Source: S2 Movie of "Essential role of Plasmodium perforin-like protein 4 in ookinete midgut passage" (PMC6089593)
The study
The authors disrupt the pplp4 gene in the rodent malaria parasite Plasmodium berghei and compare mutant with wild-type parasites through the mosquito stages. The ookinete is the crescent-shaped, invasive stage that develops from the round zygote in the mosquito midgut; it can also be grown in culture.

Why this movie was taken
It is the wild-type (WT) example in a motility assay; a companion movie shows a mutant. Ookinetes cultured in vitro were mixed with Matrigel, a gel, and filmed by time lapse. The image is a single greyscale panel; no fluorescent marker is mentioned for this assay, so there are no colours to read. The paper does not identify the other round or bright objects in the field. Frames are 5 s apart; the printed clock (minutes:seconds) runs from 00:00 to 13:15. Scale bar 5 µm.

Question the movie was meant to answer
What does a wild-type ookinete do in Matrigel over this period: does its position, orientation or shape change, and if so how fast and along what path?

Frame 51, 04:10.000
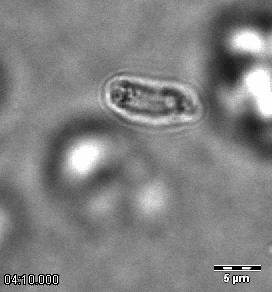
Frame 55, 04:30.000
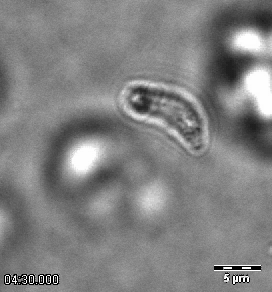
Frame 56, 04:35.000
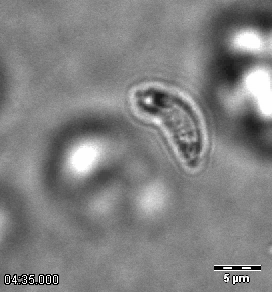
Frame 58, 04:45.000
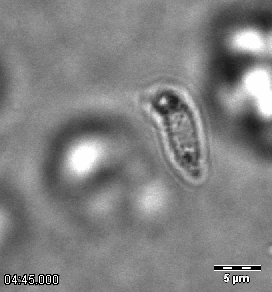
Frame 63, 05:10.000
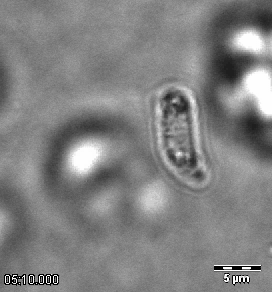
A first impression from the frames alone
The body threads around a bend that stays almost fixed in the gel during the fastest glide. Seen: from 04:10 to 04:45 a new hollow appears near the leading end. During the burst (rear about 14 µm/min by the notes, against a usual 1–1.5 µm/min) the hollow shifts only about 1 µm in the gel while the body slides past it, so it passes along the cell from front to rear. Known: apicomplexan gliders move by pulling surface adhesins rearward, and the pellicle with its microtubules is usually treated as a stiff curved shell. Inference: a rigid rolling crescent would carry its bend along, so the cell is probably flexing around a discrete adhesion or a gel gap. The site could act like the constriction seen when parasites cross barriers, here without a host cell.

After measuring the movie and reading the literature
A gliding ookinete's bend stays nearly still
In one fast turn of a wild-type malaria ookinete in gel, the bend moved less than 1 µm while the body slid 3-6 µm past it; only some other turns did this, and a cell of fixed curved shape that rolls could look the same.

An ookinete must turn as it burrows. Here one turn can be followed closely, but two limits come first. The cause of the bend cannot be tested, because there is no depth, membrane or gel marker. And the test that could be run, whether a fixed shape is enough, came out against the need for flexing.

What is seen: around 04:30 the wild-type cell swings from pointing right to pointing down, with a hollow on its inner flank. Over frames 53-58 the front travelled 6.0 µm and the rear 4.5 µm, while the hollow shifted 0.41 µm net and never more than 0.77 µm from its median. In the four securest frames it shifted 0.5-1.0 µm against about 3 µm for the ends. The curvature peak ran back along the cell. Stage drift is excluded; before 04:30 the hollow is too shallow to place.

How often: scanning both movies automatically gave seven runs in which a bent cell advanced at least 1 µm. The hollow stayed nearly still in three of seven, one of four in wild type and two of three in the pplp4 mutant; one mutant run was intermediate and three wild-type runs were not fixed. Two further wild-type windows also moved with or beyond the cell. So this is an occasional event in two cells, not a rule, and one mutant cell does it without PPLP4.

What it means: the first reader took the moving bend as a sign of flexing round an adhesion or gap. But ookinetes are described as approximately fixed left-handed corkscrews on helical paths, and a corkscrew on its own track leaves each bend in place. When one fixed 3D curve was fitted with free orientation in each frame, it matched the midlines to 0.12-0.16 µm in both cells; even a flat crescent was nearly as good. In favour of flexing, both cells become almost straight (5-10° of turn), where a helix of the published track size keeps at least 22°. The fit is permissive, so flexing is neither shown nor excluded. No narrowing was measured at the bend.

The source paper reports speeds and three still frames. The nearest opened paper shows Toxoplasma passing through constrictions that stand still in gel, with inward forces, and says that such constrictions were reported in ookinetes from 1966. What remains new is a set of gel-frame measurements for a one-sided bend in one wild-type and one mutant cell. Fast 3D imaging in bead-loaded gel would separate a rolling corkscrew from an anchored, flexing cell.

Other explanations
(1) Flexing body round a gel-fixed traction zone or gap (first reader), about 40%. For: nearly fixed bend with body sliding past, 3 of 7 advancing runs; nearly straight phases; published reports that ookinetes are flexible and constrict. Against: 3 of 7 runs not fixed and 1 intermediate; fixed-shape curves fit; no narrowing at the bend.
Within (1), a Toxoplasma-like attachment ring: for, stationary feature passing front to rear; against, no annular narrowing, no force data. A passive gel gap or debris: WT turns beside an out-of-focus object, the mutant away from debris; untested.
(2) Planar rigid crescent, rolling and tilting: part of the 50%. Against: WT helix fits better than planar (0.120 vs 0.155 µm). For: mutant fits equally. The first reader's statement that a rigid crescent would carry its bend along is not decisive in projection.
(3) Segmentation or drift artefact, under 3% for f55-58. Remainder, about 7%: mixed or other.

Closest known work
Nearest: PMC9839348 (opened at passages; Toxoplasma in 3D, 2022): constrictions stay stationary in the matrix and pass front to rear, with ring-shaped inward force, at least one per body length in 99 of 99 wild-type parasites; it says stationary annular constrictions were reported in ookinetes in peritrophic membrane and microvilli (Freyvogel 1966; Zieler and Dvorak 2000; Vlachou 2004; originals not opened). Differs: here a one-sided bend, no measured narrowing, only 3 of 7 runs. It also reports that MyoA and MIC2 mutants bend sharply without constrictions.
PMC3402405 (passages): P. berghei ookinetes in Matrigel; helical WT gliding, drastic shape changes and constrictions in IMC1h mutant.
PMC4286792 (passages): helical paths, approximately fixed corkscrew shape; source of the best explanation.
PMC7471008 (passages): cites flexible, temporarily constricted ookinetes.
PMC3912903 (passages): speed and meandering of shape mutants; no stationary bend.
Left as new: only gel-frame numbers for a bend in one WT and one mutant cell.

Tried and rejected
That flexing is needed: not upheld; fixed-shape curves fit to 0.12-0.16 µm. That bends are generally gel-fixed: rejected; 3 of 7 runs, WT 1 of 4, plus WT f36-44 and f72-84. Drift or splice: rejected. Threshold dependence: rejected for f55-58, real for f52-54. Ring constriction: no narrowing, though the halo could hide a shallow one. WT f97-112 optical boundary as a second constriction: set aside, the halo inverts there and focus crossing explains it; its run also counts against fixity. Mutant f98 (72°) and the front/rear values of f121-127 not used, because the end detection fails. Handedness: a projection cannot give the sign of torsion.

